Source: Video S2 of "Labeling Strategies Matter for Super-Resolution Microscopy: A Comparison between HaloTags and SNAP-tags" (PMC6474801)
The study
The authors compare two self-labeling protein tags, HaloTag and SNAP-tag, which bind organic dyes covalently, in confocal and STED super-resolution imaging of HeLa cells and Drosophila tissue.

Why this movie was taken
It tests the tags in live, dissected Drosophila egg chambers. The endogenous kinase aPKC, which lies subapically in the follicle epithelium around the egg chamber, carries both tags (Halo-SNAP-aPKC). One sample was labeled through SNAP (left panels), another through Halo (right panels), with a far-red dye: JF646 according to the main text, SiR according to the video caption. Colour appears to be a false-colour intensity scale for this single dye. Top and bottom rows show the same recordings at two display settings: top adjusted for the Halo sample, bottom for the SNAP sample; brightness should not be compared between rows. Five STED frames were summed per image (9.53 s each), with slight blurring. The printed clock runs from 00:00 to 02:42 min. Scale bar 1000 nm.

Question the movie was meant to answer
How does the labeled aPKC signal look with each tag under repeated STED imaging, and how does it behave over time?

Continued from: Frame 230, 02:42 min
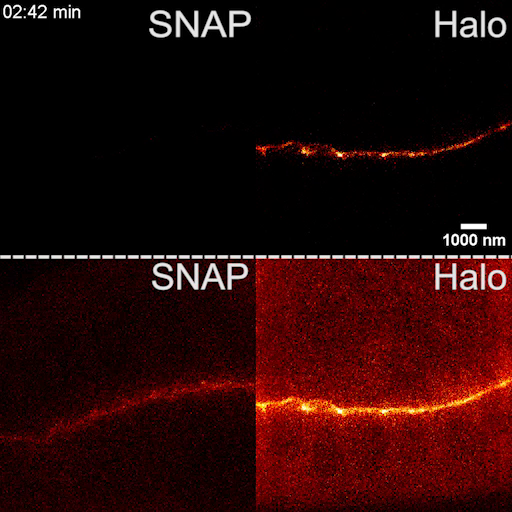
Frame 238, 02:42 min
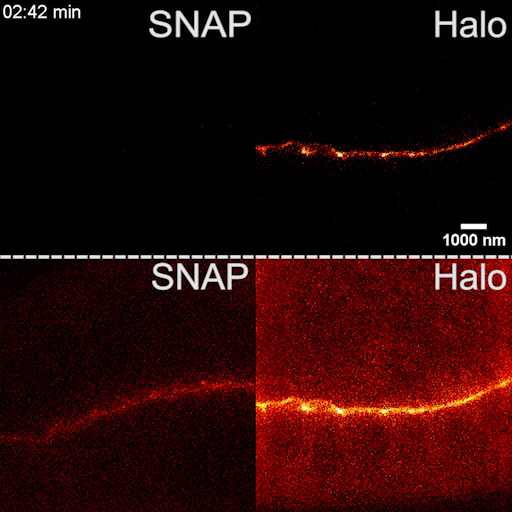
The follicle cells are not seen at a later moment here. The clock stays at 02:42, and aPKC keeps the same foci, arch and fine speckle in the Halo sample, so this is the last summed exposure held on screen. The few SNAP specks that fade or shift at the matched setting are video encoding, not further bleaching or aPKC leaving the cortex.

The evidence therefore closes at eighteen exposures over about 162 s, which show a lasting apical aPKC domain with recurrent accumulations, on a cortex that shifts slowly. Separating anchored clusters from membrane folds would need a membrane marker alongside aPKC, and measuring turnover within them would need photobleaching recovery or single-molecule tracking.

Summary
In other work, follicle cells use apical aPKC, with Par-6, Cdc42 and Crumbs, to exclude basolateral proteins and position their junctions (PMC2885938, PMC6703713). Here both samples keep labelled aPKC in a narrow band, probably the apical cortex, through eighteen exposures from 00:00 to 02:42. Halo-labelled aPKC shows four recurrent foci, about 1.5 µm apart. They sometimes dim or blur, as the second and fourth do at 02:03, then become compact again. Two weaker sites lie beyond the fourth focus: one about 1.5 µm away, clearest until 01:06, and one about 1.1 µm away, present in every exposure from 01:35. An arch meets the band at the third focus throughout, with varying clarity, so two layers of aPKC-bearing membrane probably lie there. A strand near the first focus lengthens from a short tip into a slanting, curved line from 00:57 onward. SNAP-labelled aPKC fades, while two overlapping strands at its dim end merge and then give way to a step. Bleaching is the likeliest cause of the fading. Stable foci do not mean immobile kinase molecules, because turnover was not measured.

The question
The movie answers partly. Halo-labelled aPKC is brighter from the start and keeps readable foci to the end. SNAP-labelled aPKC is barely detectable at the matched setting by 00:38 and nearly gone by 01:16, but that setting hides weak signal and exaggerates both the starting gap and the fading. In the lower row SNAP starts at about a third of Halo's brightness and still keeps about 64% of its own signal at 02:42. Halo keeps about 65% in the upper row and 84% in the lower, where its brightest pixels are clipped, so its true loss is uncertain. Faster fractional bleaching with SNAP is therefore possible but not shown, and each tag is seen in one sample. Both samples keep aPKC cortical, so the fading is not visible loss of polarity. Labelling efficiency, dye brightness, imaging depth and focus could all contribute to the difference.

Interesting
1. The Halo foci shift together along the cortex by about 0.18 µm between 00:00 and 02:42, nearly keeping their spacing. The rising part of the band does not move as a simple sideways drift of the whole field would require, so slight rotation, a focus change or sliding along the cortex must contribute. At about 0.07 µm/min this is far slower than the 0.4–0.6 µm/min maximum egg chamber rotation reported for two altered integrin or laminin genotypes (PMC5507772). I am confident of the shift but not its cause. A basement-membrane or fiducial marker would separate the options.

2. aPKC accumulates at sites about 1.5 µm apart, perhaps Par-6/aPKC clusters, membrane folds or groups of microvilli. In intestinal cells, STED finds Par-6/aPKC clusters mostly within microvilli or near their bases (PMC9674336). Recurrence is well supported; identity and regular spacing are not, with so few sites. Two-colour STED with membrane, actin and Par-6 markers would test identity, photobleaching recovery would measure turnover, and more cells would test spacing.

3. The dim end of the SNAP band sinks gradually by about 0.25 µm, and up to 0.4 µm at the step, mostly after 01:35, while the rest rises by about 0.1 µm. The cortex may be deforming near a cell contact or fold. Early follicle cells show apical myosin pulses lasting about three minutes (PMC5805408), a similar timescale, but no myosin is seen here and a tilted surface moving through focus could look the same. The movement is well supported, its cause is not. Z-stacks with junction and myosin markers would test this.

